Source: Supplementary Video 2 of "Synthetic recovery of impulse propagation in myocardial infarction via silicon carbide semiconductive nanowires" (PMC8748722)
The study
The authors make thin silicon carbide nanowires (about 20 nm wide, about ten micrometres long), add them to cultured heart cells and inject them into injured rat hearts, and test how cells and tissue respond, including their electrical activity.

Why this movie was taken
It is part of the live imaging of how cells and nanowires interact. The cells are cardiac myofibroblasts; the methods describe isolating them from the ventricles of 1–2-day-old rats. Green is a live actin stain (CellMask Green Actin Tracking Stain). Red is the nanowires, chemically labelled with the dye Abberior STAR 580. Single panel, laser-scanning confocal microscope, 63x objective, 37 °C and 5% CO2. Scale bar 4 µm. No clock is printed. The companion recording in HL1 cells was taken every 2 min for 30 min; the interval for this movie is not stated. The file has more frames than distinct images, so some frames repeat.

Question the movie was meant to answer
How do the cell's actin and the nanowires behave relative to each other over time, in position and in shape?

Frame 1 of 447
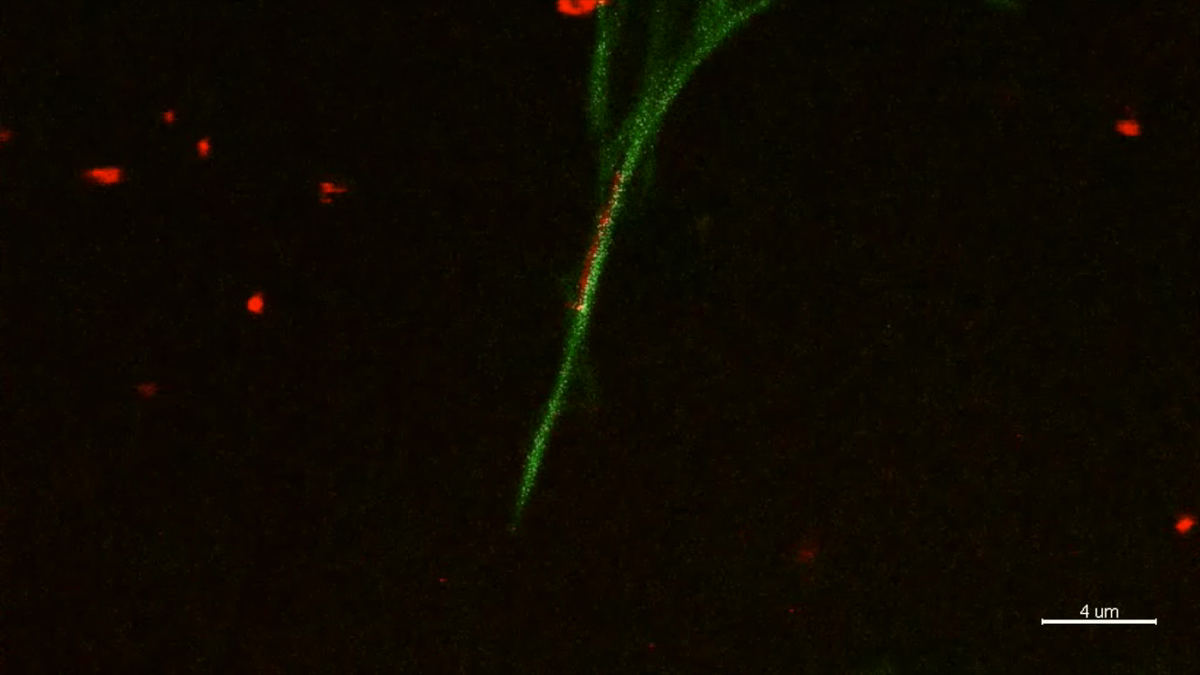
A cardiac myofibroblast has drawn part of its edge into a long, thin process packed with actin, and a nanowire is already lined up along it. In these cells, actin filaments are known to be cross-linked into bundles and pulled on by myosin II, with tension passed to the substrate through adhesions. Polymerisation extends a process, while contraction and loss of adhesion pull it back. Here several actin-stained bundles from the cell body, which lies mostly out of view, converge into one tapering strand that runs roughly 13 µm beyond the junction. It could be a growing protrusion or a trailing retraction fibre, and a single frame cannot say which.

The labelled nanowire, about 5 µm of it in focus, runs nearly parallel to the strand just past the junction, hugging one flank and overlapping the actin signal at its far end. That alignment suggests mechanical coupling, but confocal resolution cannot tell whether the wire sits inside the cell, in a membrane fold or on the surface. Other labelled material, probably clumped or steeply tilted wires, lies away from the process and can serve as a reference for cell-driven motion. The test is whether wire and actin now move and bend together, or slide past each other.

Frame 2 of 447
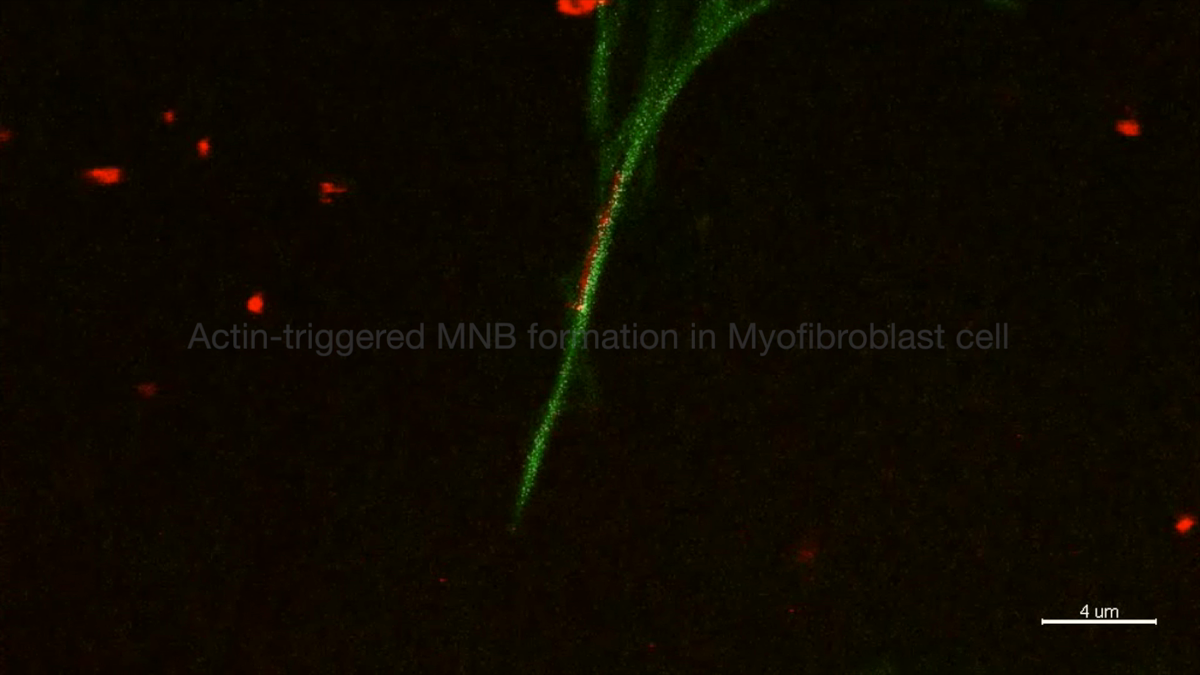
The myofibroblast's process and its nanowire have not visibly changed: the actin strand keeps its length, taper and faint side branch, and the wire lies along the same flank with its far end still meeting the actin signal. Because the file repeats images, this is probably the same scan shown again, so it says nothing about whether the process is stable, under tension or growing, or whether the wire is anchored to it.

The only addition is the authors' fading title, which attributes "MNB formation" (the abbreviation is not spelled out here) to actin. That is their interpretation and is not yet shown by the movie. If actin does drive it, the strand should change first, or together with the wire, while the labelled material away from the cell stays put. A wire that moved independently of the actin would argue against that.

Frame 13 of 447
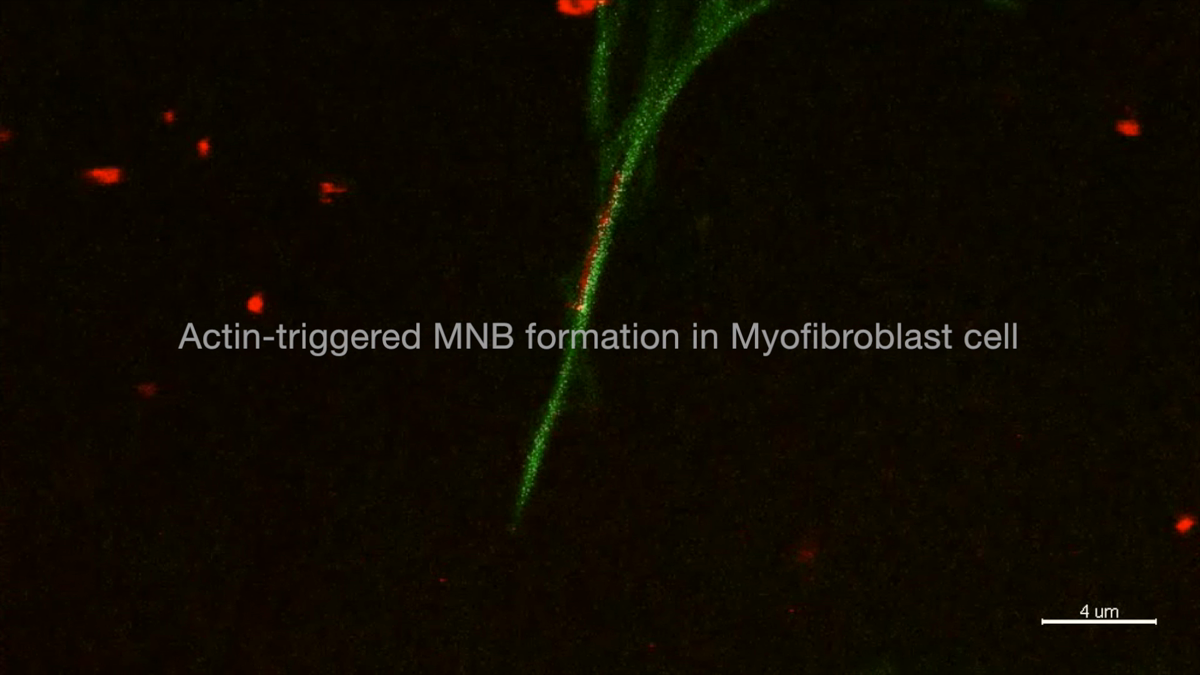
The myofibroblast's process and its nanowire show no change over this interval. Even the fine speckle of the actin signal appears the same, so this is almost certainly one scan held on screen while the title comes up. The stillness therefore says nothing about actin turnover, myosin tension or how firmly the wire is attached, and it should not be read as a stable, anchored state.

The held image does refine the starting point. What I called a faint side branch, partway between the wire and the tip, looks more like a thin, actin-poor web against the strand, possibly a small membrane veil or residual lamella. The wire's far end, where it meets the actin signal, has a short sideways stub. That could be a bent tip, a second wire fragment or slight movement during scanning, so it is not yet evidence that the cell has bent the wire.

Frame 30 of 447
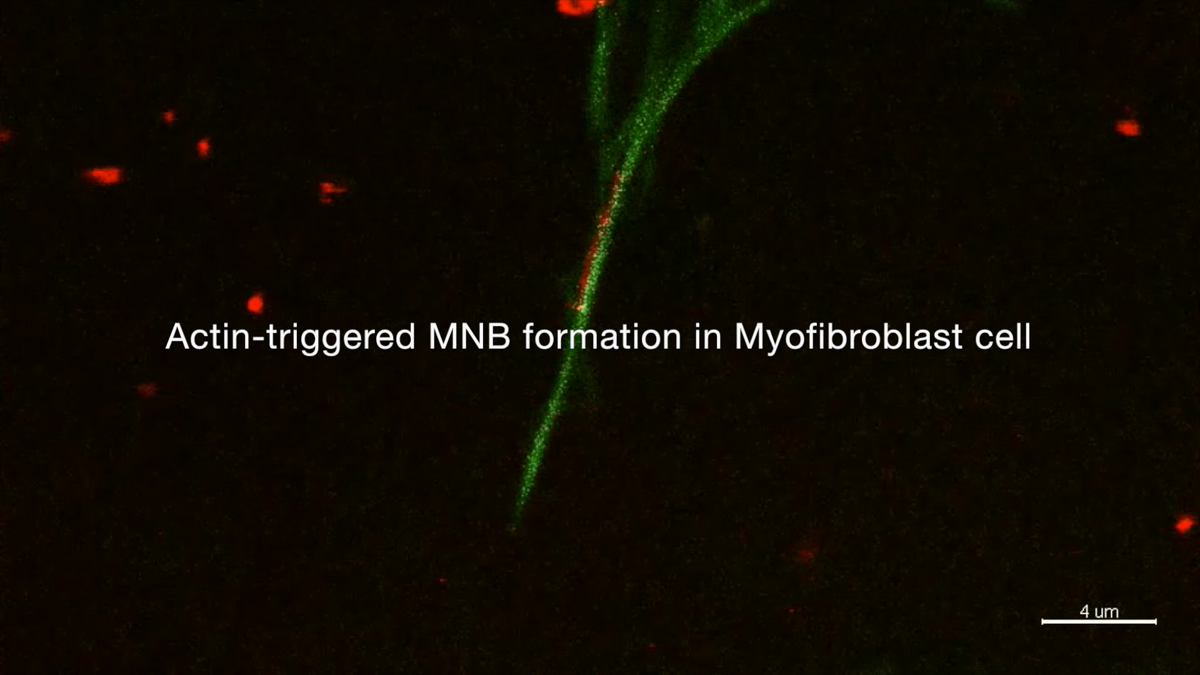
The myofibroblast's process and its nanowire again show no change. The actin strand, the wire along its flank and the off-cell labelled material all match the previous image, and only the title has brightened. This is still almost certainly the same held scan, so no cell time has demonstrably passed and actin turnover, contraction and wire anchorage remain untested.

One earlier point needs tightening: I treated the off-cell material as a reference for cell-driven motion, but the nearest piece to the process on the wire's side is broken into offset horizontal streaks, as a loosely tethered wire would be if it wobbled while being scanned. The compact, smooth-edged clumps are safer references. By contrast, the wire on the process reads as a nearly continuous line, apart from its stub. It is probably held more steadily against the actin strand, though that does not show the cell is pulling on it.

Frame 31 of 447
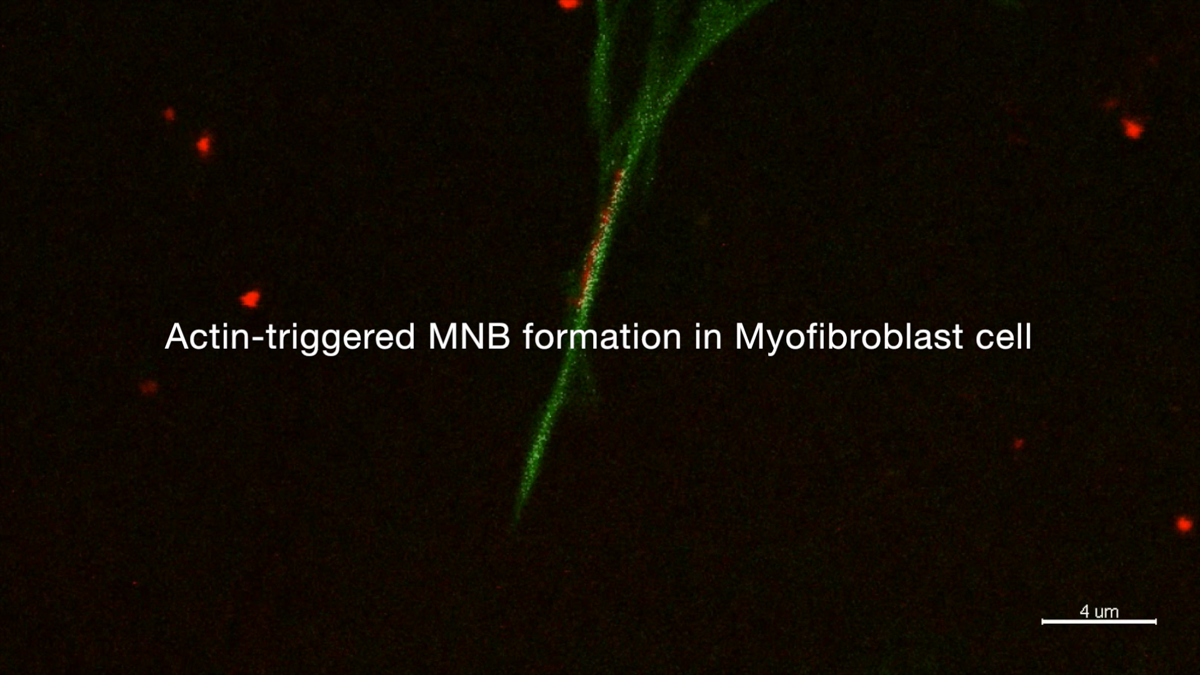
The first new scan separates the wire held by the myofibroblast from wires that are free or loosely tethered. The two streaked pieces on the wire's side of the process have gone from the focal plane and other specks have appeared on the far side, probably by Brownian motion or drift in the medium. The wire on the process keeps its place and orientation along the same flank of the actin strand, so some contact with the cell is restraining it. Whether that contact is membrane adhesion, a membrane fold or a link to actin cannot be told.

The sideways stub at the wire's far end is still there, at nearly the same place on the wire. Random wobble during one scan is therefore a poor explanation; a kink, a second fragment or a piece held in a local fold fits better, though none shows that the cell bent the wire. The actin bundles still converge at the same junction. The faintest part of the tip ends perhaps 0.3 µm nearer the cell body, but the brighter part does not move, so this is not yet retraction, and no coordinated pulling or bending is visible.

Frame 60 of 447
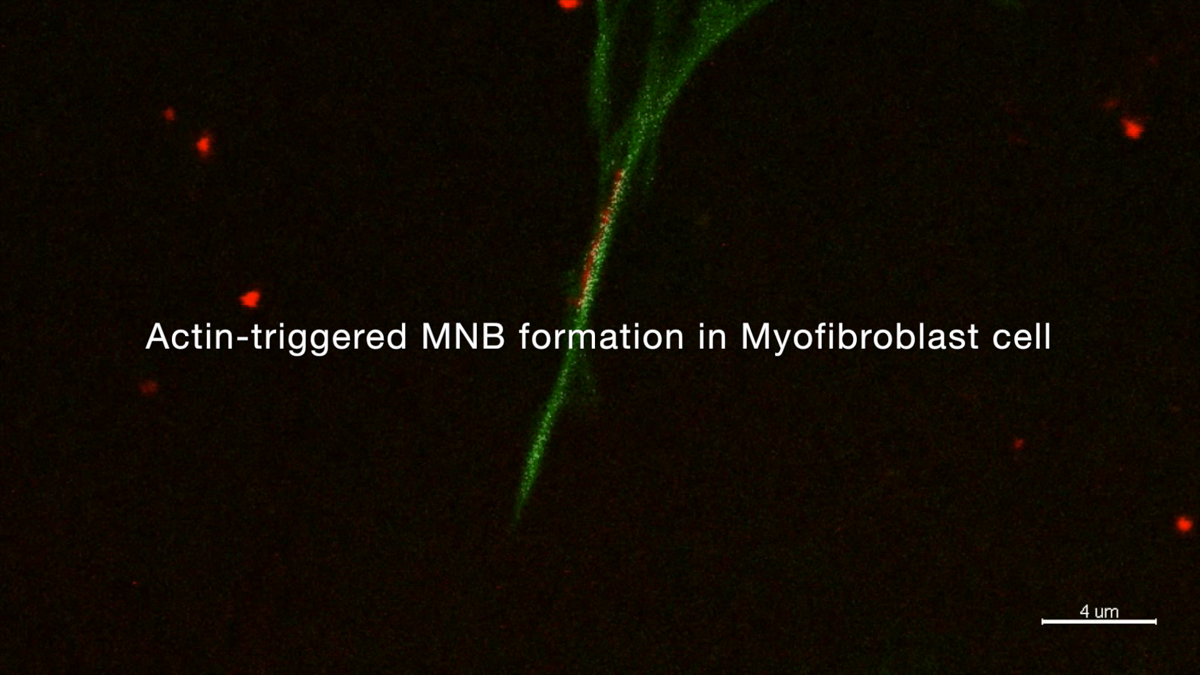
The myofibroblast's process and its nanowire show no change: the actin strand, the wire on its flank and even the loose off-cell pieces match the previous scan. Brownian motion should have shifted at least the loosest pieces, so this is one scan held on screen and not a pause in the cell. Actin turnover, myosin pulling and wire attachment remain untested here.

The hold does suggest a timescale. Each scan so far has lasted about 30 frames, so the file probably contains about 15 distinct scans. That would match the companion HL1 recording at 2 min over 30 min, though the interval here is still a guess. If it holds, the wire kept its alignment through the one real step so far, for about two minutes, long enough in other cells for dynamic actin to turn over substantially while bundled actin persists. That fits restraint by a stable bundle or the membrane around it, but one step cannot distinguish them.

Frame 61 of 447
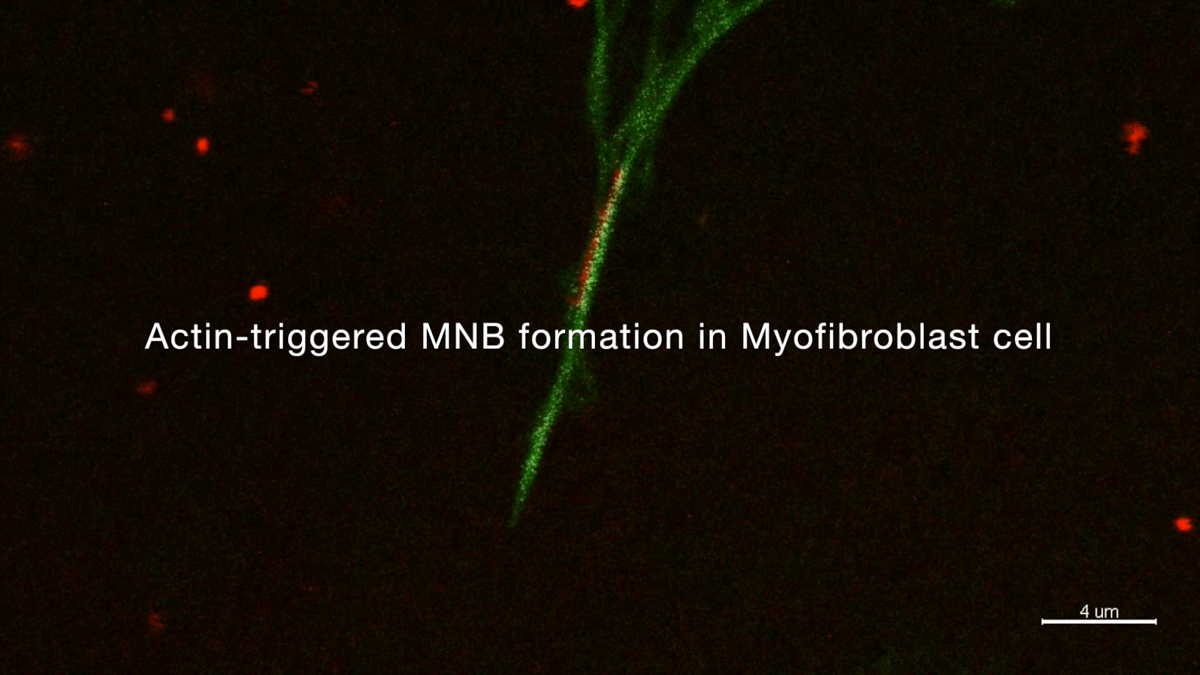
The myofibroblast keeps its wire aligned along the actin strand through a second real scan, with no sign yet of pulling, sliding or bending. The wire spans nearly the same stretch of the same flank, while fresh specks of labelled material come into focus on that side of the process, so free wires are still moving through the medium. Repeated restraint strengthens the case for a lasting attachment, though not for one specifically to actin.

The process tip now ends roughly 0.25 µm farther out, reversing the small inward shift of the previous step. That is probably fluctuation or a slight change in focus at a thin tip, not growth. Two off-cell pieces stay essentially fixed, ruling out a large stage drift, but the bright compact piece nearest the wire's side moves about 0.3 µm. I was therefore wrong to treat all compact clumps as safe references; only the ones that stay put qualify.

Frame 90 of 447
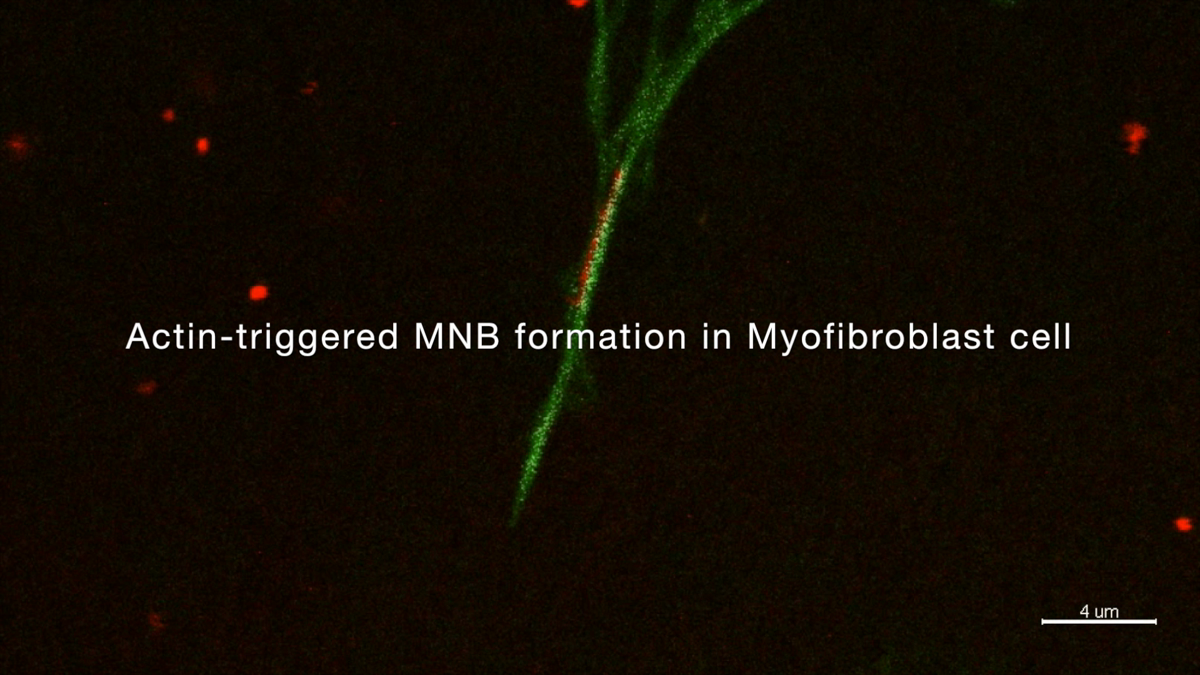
The myofibroblast's process and its nanowire show no change: the actin strand, the wire on its flank and even the loose off-cell wires match the last scan, so one scan is being held on screen. The interval adds no evidence about actin turnover, myosin pulling or wire attachment. It does fit the roughly 30-frame rhythm of new scans.

The held scan shows the contact more clearly. Toward the junction the wire overlaps the actin signal, while farther out it lies at the strand's edge, so it probably crosses the bundle at a shallow angle or sits partly above or below it. Its far end still carries the sideways spur, now in a third scan, which favours a lasting kink, fragment or fold over wobble of a loose end. Only about 5 µm is in focus, against a nominal ten, so the wire could be short, broken or tilted out of plane; it need not be folded. Bending by the cell is still not shown.

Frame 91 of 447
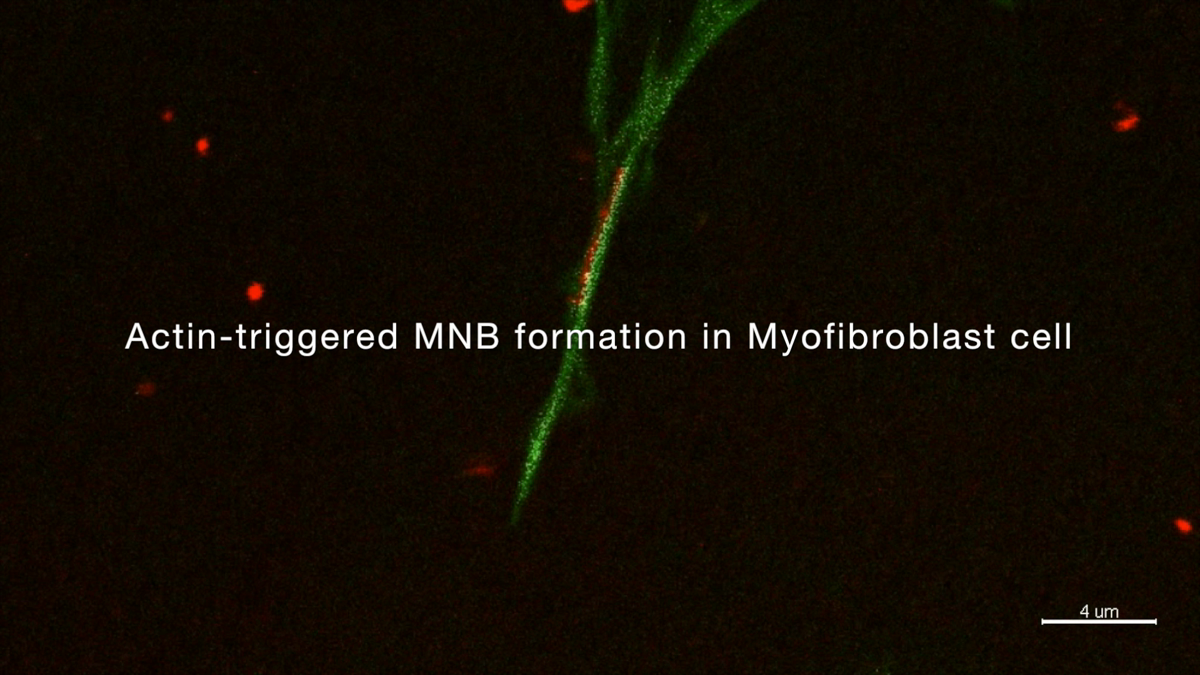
The myofibroblast holds its wire against the same flank of the actin strand through a third new scan, while unattached wires keep moving. Over this step, the irregular clump on the far side shifts about 0.5 µm and changes outline, as a tumbling or loosely tethered piece would, and other faint specks leave the focal plane. Compared with the first scan, the wire's inner end and its spur lie 0.15–0.2 µm nearer the cell body once common drift is removed. That is small, but it is directional, so slow inward transport is now worth testing; it could come through actin or through the membrane.

The actin strand shows no clear growth or retraction: its tip ends within about 0.15 µm of its last position, supporting the reading of the earlier in-and-out shifts as fluctuation. The thin side web looks slightly more sharply outlined, perhaps from a small membrane movement or focus change. A streaked piece of labelled material has appeared about 1 µm from the strand near its tip, without visible contact. Whether the cell captures it or it drifts away is worth following. Bending of the held wire is still not seen.

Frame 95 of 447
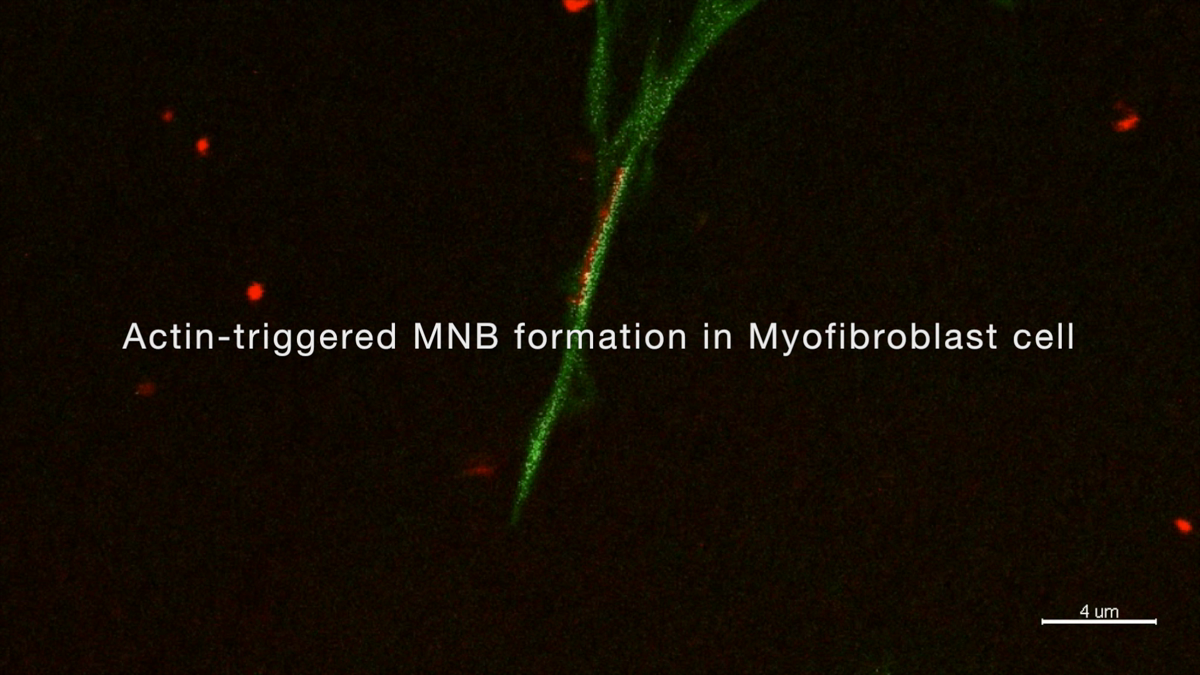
The myofibroblast's process and its nanowire show no change: the actin strand, the held wire and even the loose piece near the tip match the last scan, so the same scan is still on screen while the title begins to fade. Whether the cell captures that piece, pulls on its wire or turns over its actin remains untested.

The held scan does add a detail about the contact. Near the wire's far end, faint actin signal bulges past the strand on the wire's side, so the wire there is bordered by actin-stained material on both flanks. That would fit a small cortical fold or ruffle partly enclosing the wire, though a flat veil above or below it would look the same at this resolution. The short sideways spur lies at this bulge's outer margin, about 0.5 µm beyond its centre. Bulge and spur are therefore separate marks, one of actin and one of the wire, and whether the gap between them changes will show whether the wire moves relative to the nearby cortex.

